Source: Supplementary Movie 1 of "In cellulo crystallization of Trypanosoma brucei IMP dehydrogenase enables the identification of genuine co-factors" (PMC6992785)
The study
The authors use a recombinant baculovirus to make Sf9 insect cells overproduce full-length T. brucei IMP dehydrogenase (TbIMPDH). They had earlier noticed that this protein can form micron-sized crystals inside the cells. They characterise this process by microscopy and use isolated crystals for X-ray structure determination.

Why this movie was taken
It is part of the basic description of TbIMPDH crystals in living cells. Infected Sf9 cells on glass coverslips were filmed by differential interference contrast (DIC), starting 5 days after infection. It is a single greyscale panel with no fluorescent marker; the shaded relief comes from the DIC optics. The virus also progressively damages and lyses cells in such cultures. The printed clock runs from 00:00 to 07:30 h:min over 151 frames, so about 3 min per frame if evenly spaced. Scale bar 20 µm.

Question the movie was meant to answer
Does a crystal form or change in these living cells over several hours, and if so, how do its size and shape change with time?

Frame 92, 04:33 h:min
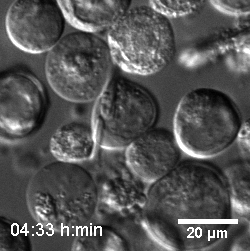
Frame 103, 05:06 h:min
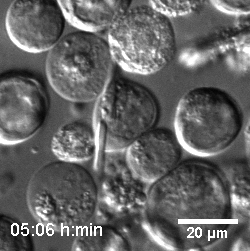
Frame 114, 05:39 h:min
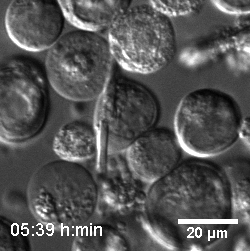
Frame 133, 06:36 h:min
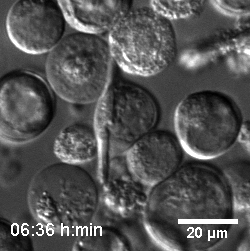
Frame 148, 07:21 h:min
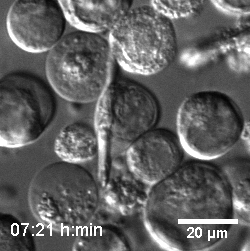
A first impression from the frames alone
The rod's inner end travels outward with its tip: possibly two overlapping needles moving apart, not one needle growing at both ends. Seen: the lower rod has a distinct, rather blunt inner end inside the cell (clearest at 05:33-06:12, with a dark dot beside it at about 05:39-05:45). By the running notes this end shifted in the same direction as the lower tip in successive intervals, while the upper process crept the other way. The rod and the upper furrow are offset sideways by about 3 µm. Inference: if one lattice grew only at its ends, internal landmarks should stay roughly still. Two side-by-side needles pushing each other apart, or a stepped crystal whose thicker layer has a moving edge, would both give a travelling inner end. If so, some of the tip advance is transport and not assembly. A change of tilt or focus could mimic part of this.

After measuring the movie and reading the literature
Inner end of crystal rod creeps outward
In one filmed insect cell, the visible inner end of a protein-crystal rod moved about 3 µm in the same direction as its growing tip, but the rod between them moved less and less evenly, so the film shows neither two needles sliding apart nor how much of the tip's advance is transport.

The test that would settle this, depth or lattice mapping through the offset, cannot be run: the movie is a single DIC plane. A second test, whether the rod body travels with its inner end, came out mixed to negative. What follows concerns one crystal in one cell.

The paper draws one bar over this growing spindle, 38 µm and later 52 µm, and calls it one crystal. The first reader saw the inner end of the lower rod move outward and suspected two needles parting.

The motion is there. After correcting drift and a 2.8 px jump with six neighbouring objects, the inner end moves about 10 px, roughly 3 µm, towards the lower tip between frames 93 and 151. Nine of nine start positions agree on 8-10 px, and an edge estimator gives 13. The cell's interior moves 3-4 px, so the net shift is nearer 2 µm. The tip meanwhile advances 28-31 px.

The mechanism is not shown. If an upper needle were leaving, its inner features should rise. Neither of the two that could be followed does: the furrow's end moves down 6 px and the granules above the rod move down 10 px. Only the far upper front rises, by about 9 px, and that is a contact point standing in for a tip. The sideways offset shrinks with time.

Nor does the rod behave as a stiff bar carried along. Seven windows on its body move 2-7 px, median 4, while its inner end moves nearly 8 over the same frames. These windows have little texture and some include the cell's fixed lower edge, so the result weakens transport without excluding it. It leaves room for a receding thick layer, or for cytoplasm and focus changing over a crystal that continues unseen.

I still favour one needle, perhaps stepped, growing at both ends and partly shifted downward, at about 40%. Optical or shape effects and a moving edge each have over 20%; two needles about 15%.

Other movies do not settle it. In Movie 3 the left tip moves 11-12 µm along the axis and features behind it follow, but by amounts falling from about 50 to 5 px, which is not rigid shift. Movies 2 and 4 offer no usable landmark.

The paper reports growth, rotation and breakage, and marks degraded middles, but not this shift; nor do the passages read in two follow-ups. What remains is a small caution: tip advance against the coverslip need not equal growth at that end.

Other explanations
1. Optical or shape effect: tilt, focus, cytoplasm and granules receding over a crystal that continues above (about 23%). FOR: granules move in step with the inner end; cell interior moves 3-4 px; rod swings 3-4 px; rod body does not keep pace. AGAINST: persists 2.9 h; two templates and an edge detector agree.
2. Moving edge of a thicker layer, or erosion of the middle, on a nearly still lattice (about 22%). FOR: rod-body windows move less than the edge; Movie 3 and Supplementary Fig. 1a show thick ends, a thinner middle and authors' 'apparent degradation'. AGAINST: granules above move with the edge; rod width does not fall (8 to 9 px peak-to-trough).
3. Two needles moving apart (about 15%). FOR: blunt inner end and 4 µm offset early; one to five visible crystals per cell. AGAINST: 0 of 2 inner landmarks of the upper part moved up (furrow end, granules); offset shrinks; authors draw one 52 µm bar.
4. Stage drift alone: excluded by registration.

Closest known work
Nearest, opened: PMC6992785 (source): same cell; reports elongation, rotation, breakage and degradation, all extension taken as growth of one crystal. Left as new: only that the rod's inner end shifts about 3 µm in this one cell, cause unknown. PMC10894269 (opened): square-based IMPDH needles in High Five cells, size as a balance of growth and degradation; no landmark tracking in passages read. PMC11961387 (opened): protocol; no growth kinematics in passages read. One recalled paper on real-time crystallisation in living cells was not in the open collection: untested.

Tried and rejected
Phase-correlation registration missed the 2.8 px jump; tracks made from it are superseded. Axis-following tip threshold stopped at the basal edge before frame 99; replaced by a check. Movie 3 template tracking slid off the tip; the eye-read 'about 50 px for several landmarks' was replaced by windowed correlation, which showed unequal shifts, so Movie 3 no longer counts as a repeat. Rigid transport of the rod was tested in 7 body windows and not supported as uniform. The dark dot was rejected as a rod landmark. Searches found no report of needles sliding in cells.

